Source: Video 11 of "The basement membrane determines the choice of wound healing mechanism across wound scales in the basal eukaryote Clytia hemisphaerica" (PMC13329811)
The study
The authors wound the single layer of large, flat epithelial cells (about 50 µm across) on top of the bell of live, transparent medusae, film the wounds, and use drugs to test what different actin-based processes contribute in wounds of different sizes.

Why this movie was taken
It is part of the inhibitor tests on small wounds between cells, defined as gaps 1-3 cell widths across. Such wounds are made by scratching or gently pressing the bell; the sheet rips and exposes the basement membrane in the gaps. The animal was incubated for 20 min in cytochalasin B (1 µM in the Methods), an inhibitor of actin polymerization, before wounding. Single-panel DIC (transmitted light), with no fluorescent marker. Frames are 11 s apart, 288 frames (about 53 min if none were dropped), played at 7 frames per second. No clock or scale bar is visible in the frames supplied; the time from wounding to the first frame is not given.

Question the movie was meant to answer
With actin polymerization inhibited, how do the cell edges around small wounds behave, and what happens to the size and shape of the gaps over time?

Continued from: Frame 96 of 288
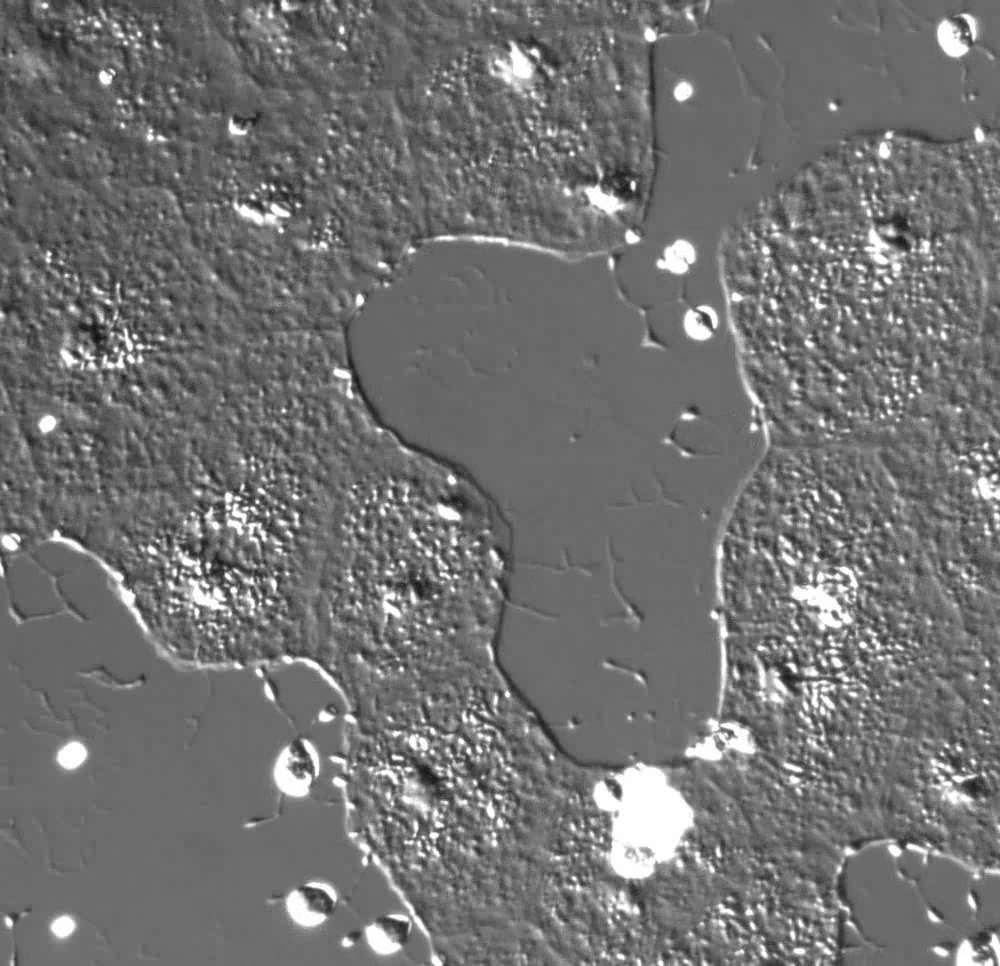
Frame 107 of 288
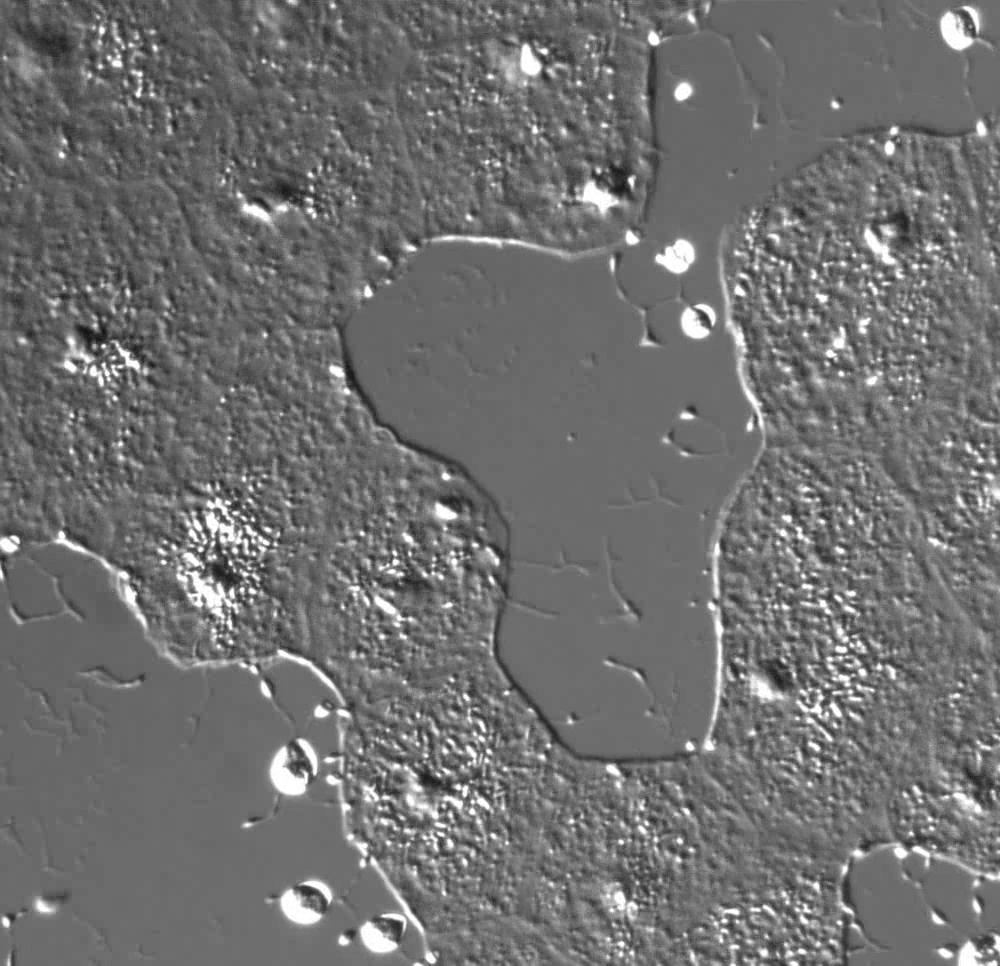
The bordering cells now move unevenly over about two minutes, so the central gap changes shape more than it closes. The lower margin keeps advancing, somewhat further than the nearby matrix remnants, and the pointed right corner holds almost still. The left margin, however, slowly bows outward while the remnants beside it barely move, a retreat of only about 1% of the gap's width. Edges pulled in different directions fit a tug between tension along the rim and tension in the surrounding cells better than crawling all around it. No lamellipodia appear, though DIC cannot exclude minor residual protrusion.

With the clump gone, faint lines show on the bare matrix near the lower-right corner, beside and below where the largest rounded body sat. They are visible as soon as the clump leaves, so they are probably the body's footprint, membrane remnants or scuffs rather than creases forming slowly as the bell contracts. The lower rim stays intact.

In the cell above the lower-left gap, rod-like granules gather into a tighter radial cluster around the nucleus. Neighbours do not change in step, which favours local transport, perhaps on microtubules, which cytochalasin spares, although focus may contribute.

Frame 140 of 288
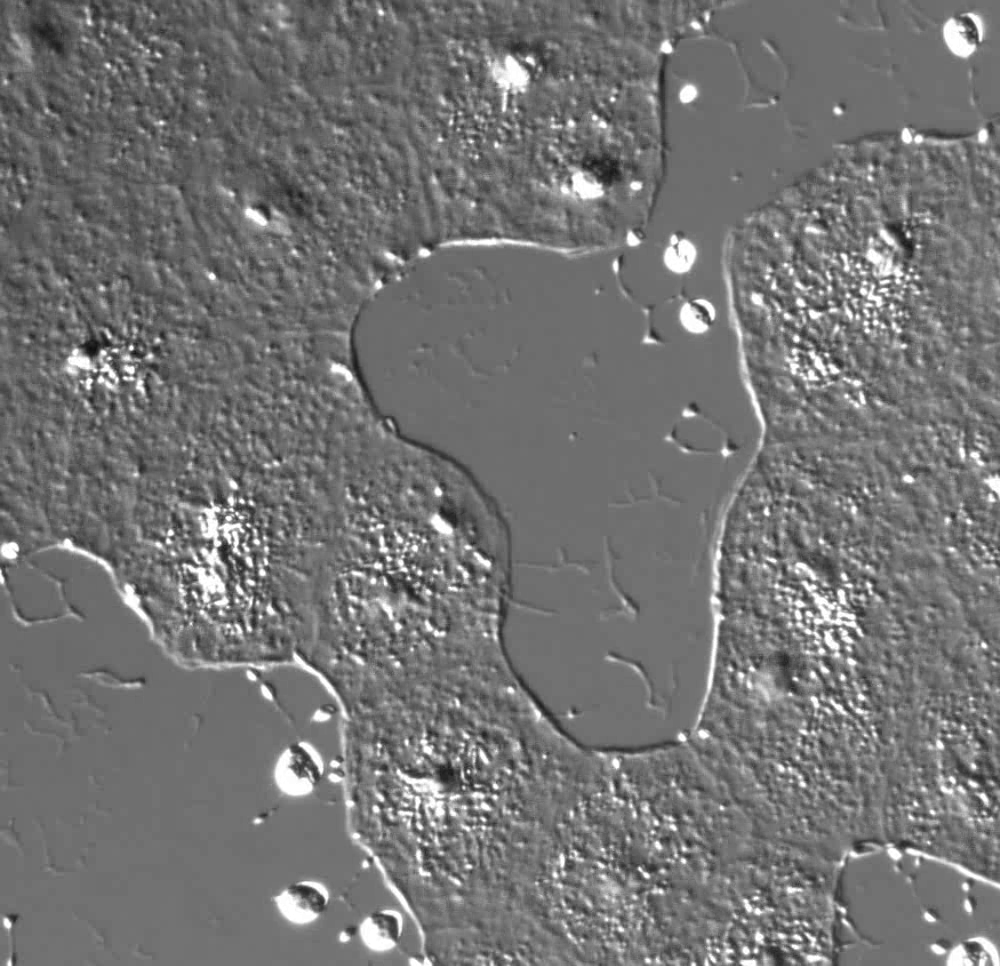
The bordering cells keep edging inward over about six minutes, with no visible lamellipodia. The gap loses about 2% of its length, and matrix landmarks draw together by almost as much, so bell deformation explains most of that. The left margin now moves inward, further than nearby marks, which is the clearest real advance here; its earlier outward bow was temporary, not lasting retraction. The lower-right corner rounds further. Residual rim tension explains both, though DIC cannot exclude small protrusions.

The right corner stays pointed, and a smooth line running from it into the sheet shows it is where two cells meet. Their shared junction probably pulls outward on it while each cell's rim straightens on either side. A bead leaves this corner and settles on the nearby matrix loop, probably a tether to a membrane remnant letting go.

In the upper of these cells, scattered granules progressively gather into two clusters, one beside the nucleus. Neighbours do not match it, again favouring local transport, though tilt or focus may contribute.

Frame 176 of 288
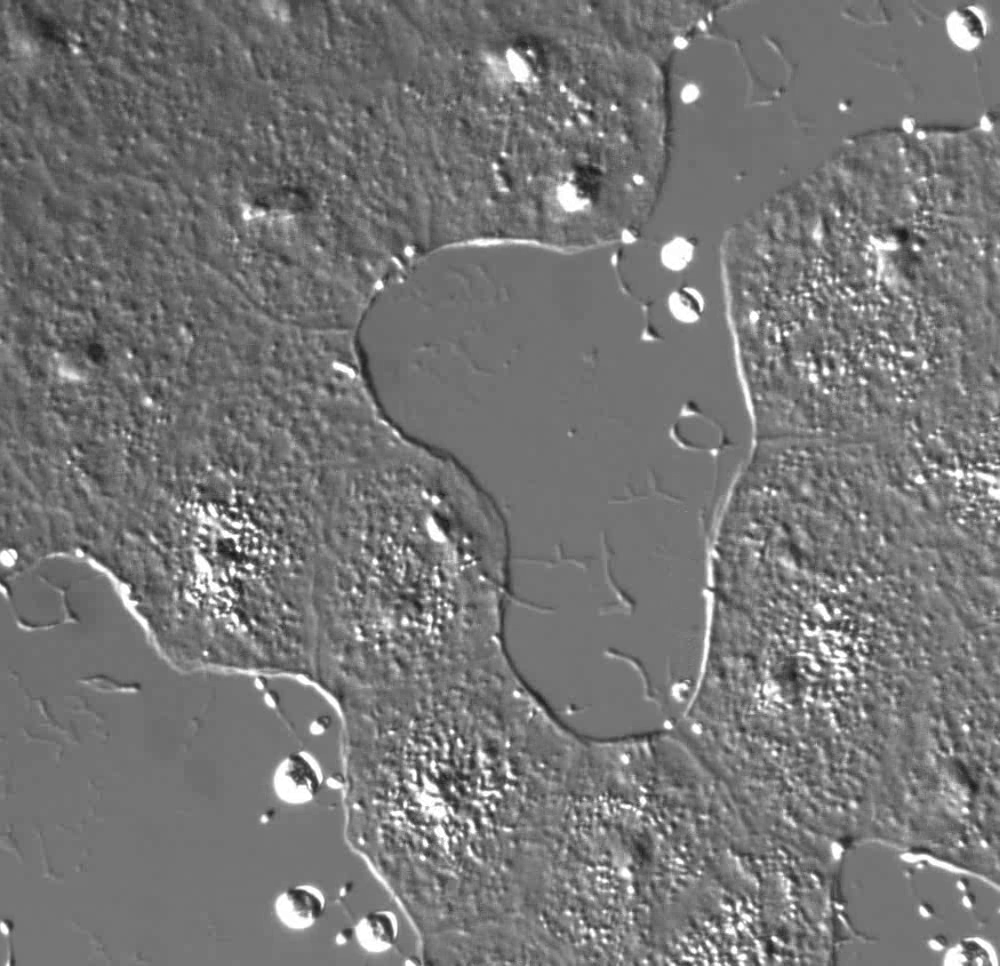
The bordering cells continue to draw their rim tight, and over about six and a half minutes the central gap narrows more across than lengthwise. Its width falls by roughly 3–4%, while matrix remnants draw together by about half that, so part is real advance. The cells move furthest at the right and lower-right corners. The right corner blunts, and the junction behind it sharpens into a straight line, as if stretched between rim and sheet. A peak on the lower-left gap's rim also smooths out. This again fits residual tension, although focus may make the junction clearer and DIC cannot exclude small protrusions; no lamellipodium appears.

In the cell above that junction, the two granule clusters disperse again, and the far-left cell loses its cluster. The earlier gathering was therefore reversible, which weakens the case for directed transport; tilt or cytoplasmic stirring could suffice.

A small round body travels steadily over the matrix from the upper-right opening to the lower-right corner in about four minutes. It is probably drifting debris, possibly a motile cell, and contributes nothing visible to closure.

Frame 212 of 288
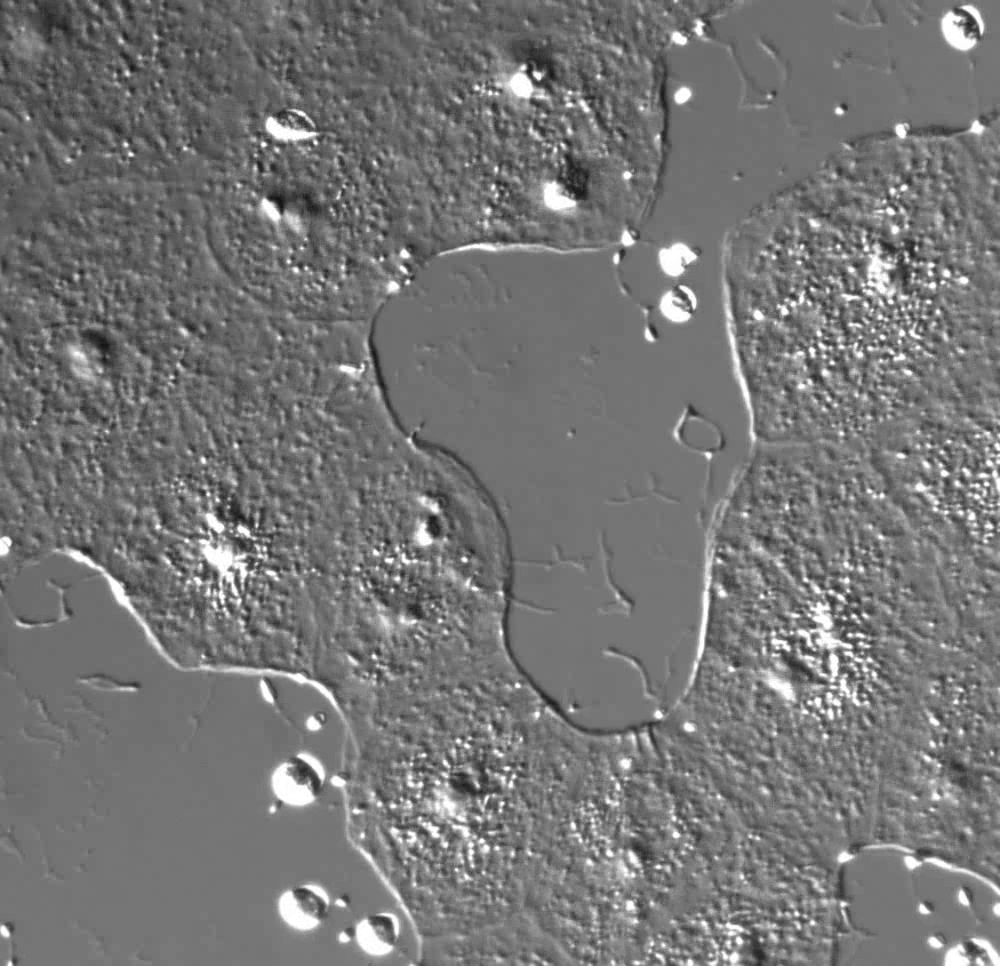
The cells on the left of the central gap now make the clearest real advance so far. Over about six and a half minutes the gap loses 3-4% of its width, mostly from a gradual inward shift of the left margin, while nearby matrix remnants barely move. The gap also shortens by about 3% as the lower margin creeps inward and the upper one moves in and straightens, again more than the matrix in the middle of the gap. Bell deformation therefore explains less than it did earlier, and the edge is moving onto newly covered matrix. No lamellipodium appears. Rim tension still fits best, though DIC cannot exclude thin residual protrusions. Short lines perpendicular to the lower rim are probably wrinkles where the edge gathers.

The lower-left gap's margin hardly moves, and the neck stays open, so closure remains local and slow.

In the cell above the lower-left gap, granules again draw into a tight radial array around the nucleus while its neighbour's differ. That recurrence makes organised arrangement, possibly along microtubules, more plausible than random stirring, though focus may contribute.

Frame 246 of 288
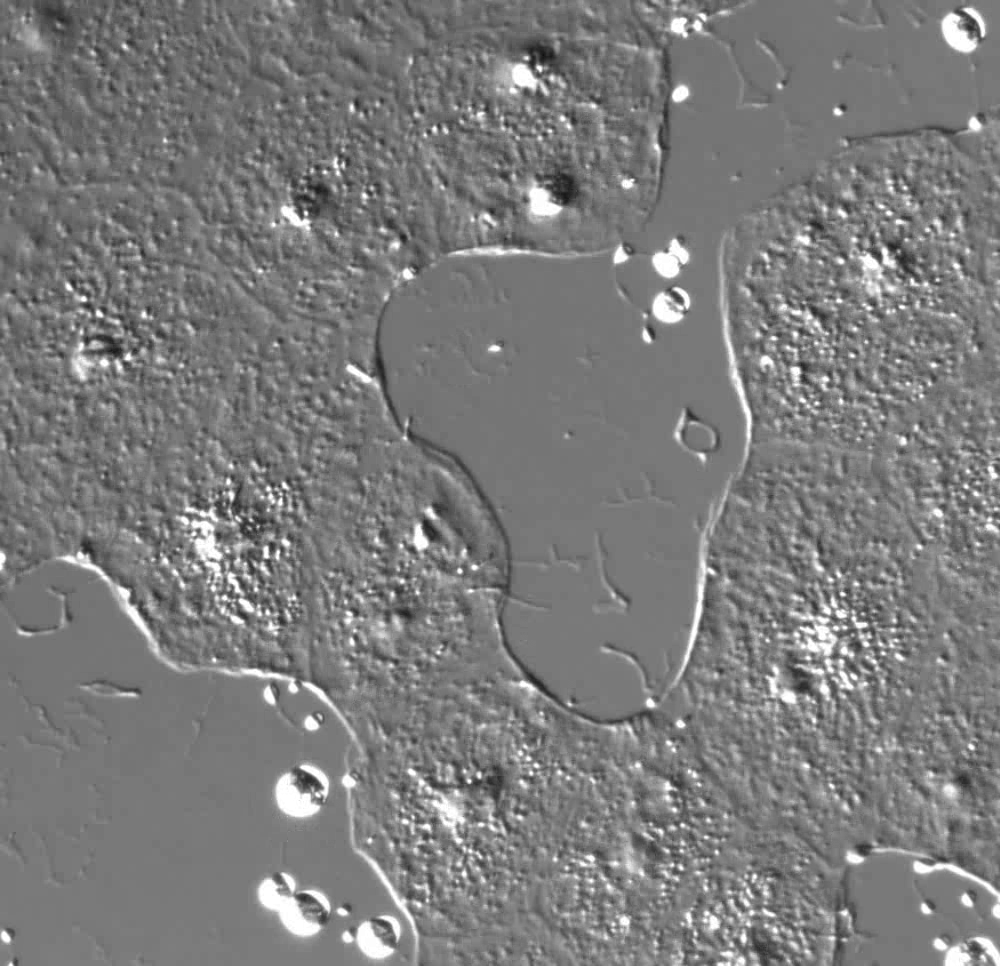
The cells left of the central gap advance again, unevenly: their margin barely moves for about four minutes, then creeps inward over roughly the last two. Over the whole interval the gap narrows by about 3% while matrix remnants in its upper part hardly draw together, so most of that narrowing is real advance, shared by the left margin and the right corner. It also shortens by about 3%, but the matrix shortens by 2% or more, so bell deformation explains most of that. The right corner blunts further as the junction line behind it fades, as expected if rim tension is winning over outward pull, although focus may contribute. Still no lamellipodium appears, though thin residual protrusions remain possible.

The short wrinkles at the lower rim disappear, so that gathering was temporary.

The lower-left gap's notch rounds slightly, but that gap and the neck stay open. Above it, the radial granule array loosens while granules sharpen around nuclei elsewhere; local rearrangement or focus could explain this.

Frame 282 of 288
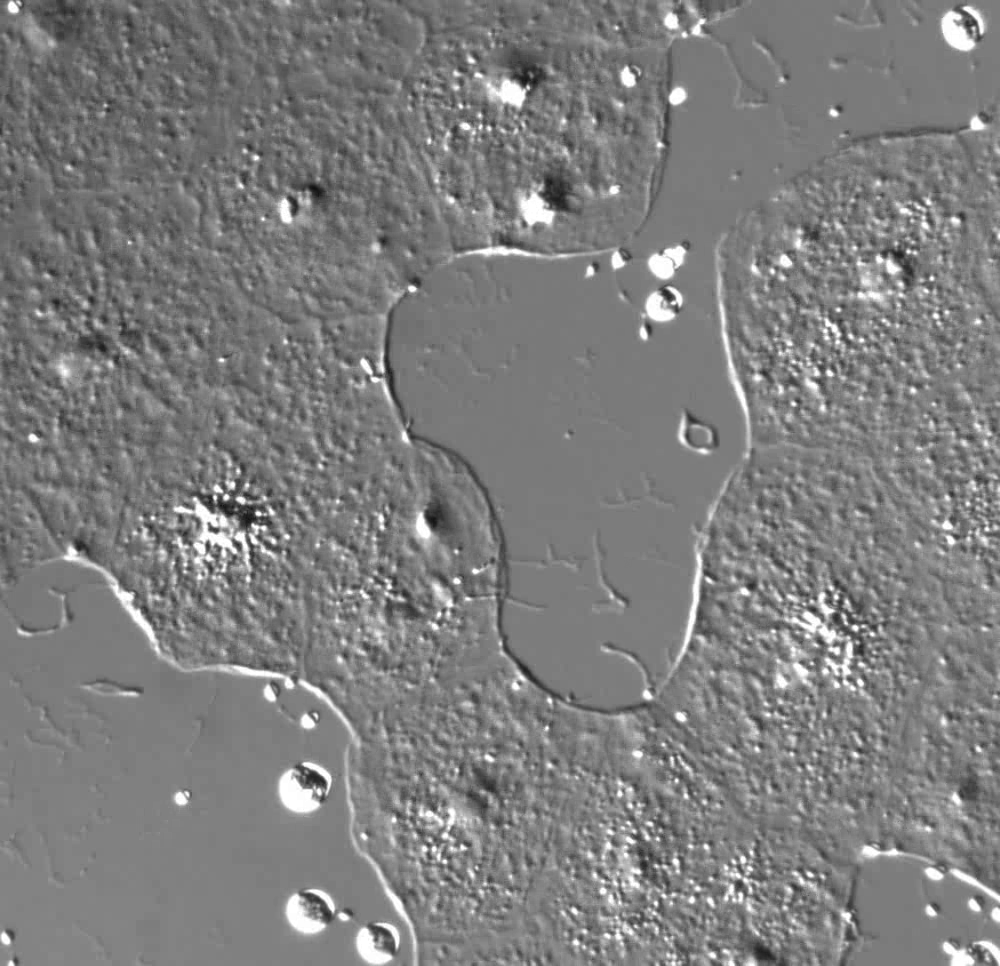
The cells left of the central gap keep advancing while the gap closes only slightly. Over about six and a half minutes the left and lower margins creep inward, shrinking the gap by roughly 2-3% each way while matrix landmarks in its middle barely shift, so most of this is real advance; the right corner stays still. Lower on the left side, where a cell bulges into the opening, the rim neither advances clearly nor retreats: it keeps close to the same position on the matrix beside it. Slow advance at hollow stretches and little movement at a bulge is compatible with tension along the rim, but it does not rule out weak, uneven protrusion. No broad lamellipodium is visible; the narrow double contour along the bulge could be a folded or thinly flattened edge.

The lower-left gap and the neck remain open. A bead leaves the former's rim near the end, and another small body travels steadily over its matrix, so debris is still coming loose.

Above that gap, granules tighten into a radial array once more while a cluster in the cell below disperses. Recurrence in one cell favours local organisation, though focus may contribute.

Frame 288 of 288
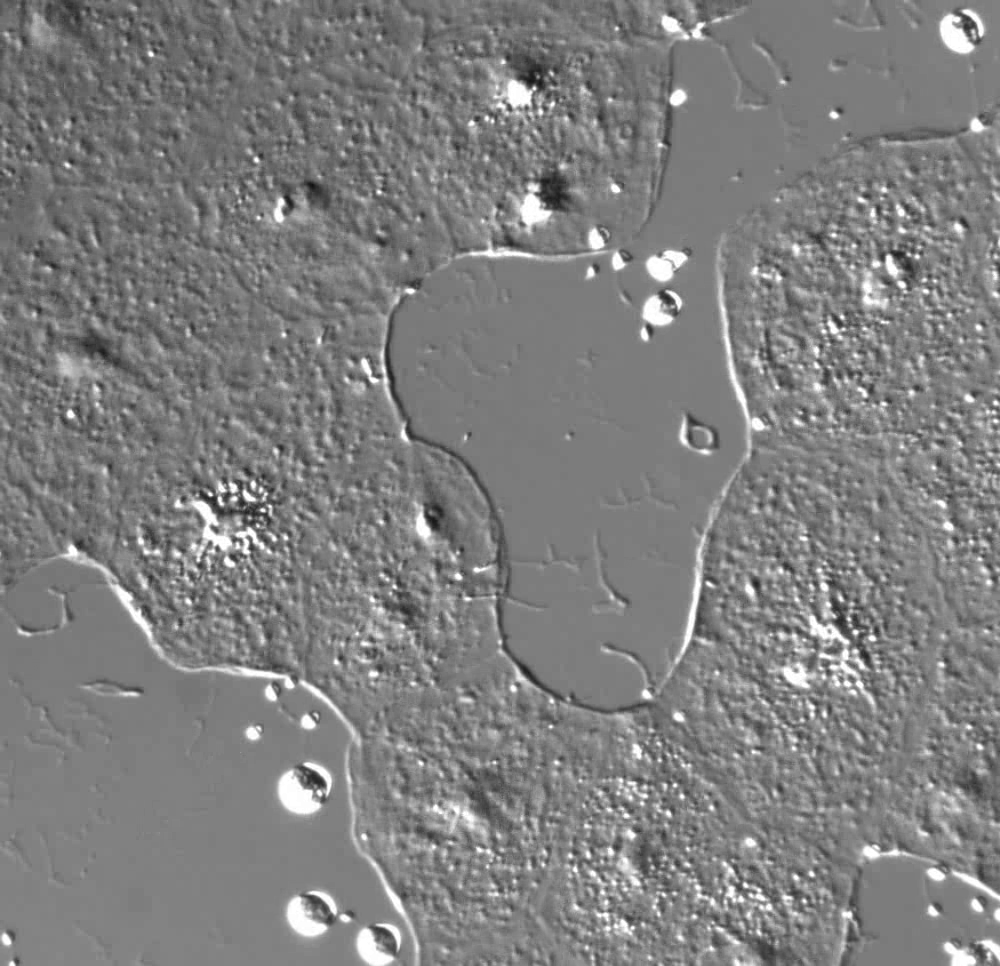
The bordering cells make no measurable advance in this last minute. The gap's outline stays in register with the matrix remnants, and the neck and lower-left gap stay open. Over about 53 minutes, then, the tiny openings between cells sealed, while the larger gap only shrank modestly and smoothed. With no broad lamellipodium ever visible, this fits cytochalasin B blocking protrusion while residual tension slowly reshapes the rim. In the same study's untreated movie of a small wound, broad lamellipodia met across the gap and it sealed in about 16 minutes, so failure here fits a drug effect; it is one wound in another animal, however, and joining a larger opening may also slow this gap.

Two bright bodies crossing the cells above and right of the gap are not cargo: they move in parallel, step for step, so they are probably debris on the chamber as the animal drifts. The small body over the lower-left gap moves another way, so it is separate loose debris or possibly a motile cell.

The radial granules above that gap become a clumped, curved cluster within a minute. That arrangement stays changeable, although focus may contribute.

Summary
The bell epithelium is a single sheet of flat cells on a transparent matrix. In untreated Clytia, cells close gaps mainly by extending actin-driven lamellipodia, followed by myosin-dependent contraction (PMC5735930). Here, under cytochalasin B, neighbouring cells sealed most of the tiny holes between them within about 9-10 min (frames 1-58), probably by contraction around each hole. The central gap stayed open for all 53 min, and its scalloped, angular rim became smooth and rounded.

Comparing the ends of the movie revises my earlier emphasis. The gap lost about a quarter of its length and at least a fifth of its width, but marks on the bare matrix drew together by roughly 13-20%. Deformation of the bell therefore accounts for most of the narrowing: up to about 32 min (frame 176) the gap shortened by 17% and the matrix by about 15%. After that the gap lost another 8-9% each way while matrix in its middle shrank by only 1-2%, so real advance was clearest late, mostly at the left and lower margins. No broad lamellipodium appeared. Rim tension from existing actomyosin probably straightened the edges, and the cells held on when debris swept past at about 17 min (frame 96).

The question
The movie answers partly. The edges stay sharp and creep slowly without broad lamellipodia. Pockets between nearly touching cells seal (frames 1, 25, 41, 58), whereas the central gap shrinks and rounds but stays open (frames 1, 96, 176, 288), as does its neck to a larger opening. In the same study, an untreated small wound sealed behind broad lamellipodia in about 16 min, and microwounds under cytochalasin B closed without lamellipodia, which the authors attribute to actin rings. Together these fit lost protrusion with residual contraction that closes holes but not a gap of this size. Smoothing of the rim favours tension over crawling but does not prove it. The movie cannot show actin or myosin, exclude very thin protrusions, or give the size of the drug's effect from one wound. Bell deformation and the connection to a larger gap also complicate the rate, and sealing of pockets may partly reflect compression of the sheet.

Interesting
1. Bare matrix compacts along with the sheet, mostly in the first half (frames 1, 50, 96, 176). Elastic recoil after wounding, epithelial pulling or bell muscle could do this, shrinking gaps without crawling; muscle is less likely if the animals were anaesthetised with tricaine, as in earlier work (PMC5735930). I am fairly sure of the compaction, not its cause. Track beads on the matrix while separately blocking bell muscle and epithelial myosin.

2. Granules gather around the nucleus in radial arrays, disperse and gather again, out of step between neighbours (frames 107, 176, 212, 288). This may be microtubule-based transport that persists when actin is impaired. Confidence is low to moderate because focus contributes. Label granules and microtubules, take z-stacks, and add nocodazole.

3. Remnants on the matrix simplify: stretched fragments round up on thin tethers, and a loop shrinks and thickens (frames 50, 96, 288). Membrane tension may drive this, and the remnants might obstruct or guide edges. I am fairly sure of the shape change, not of their identity. Use membrane and viability dyes, then compare edge speed over cleared matrix.

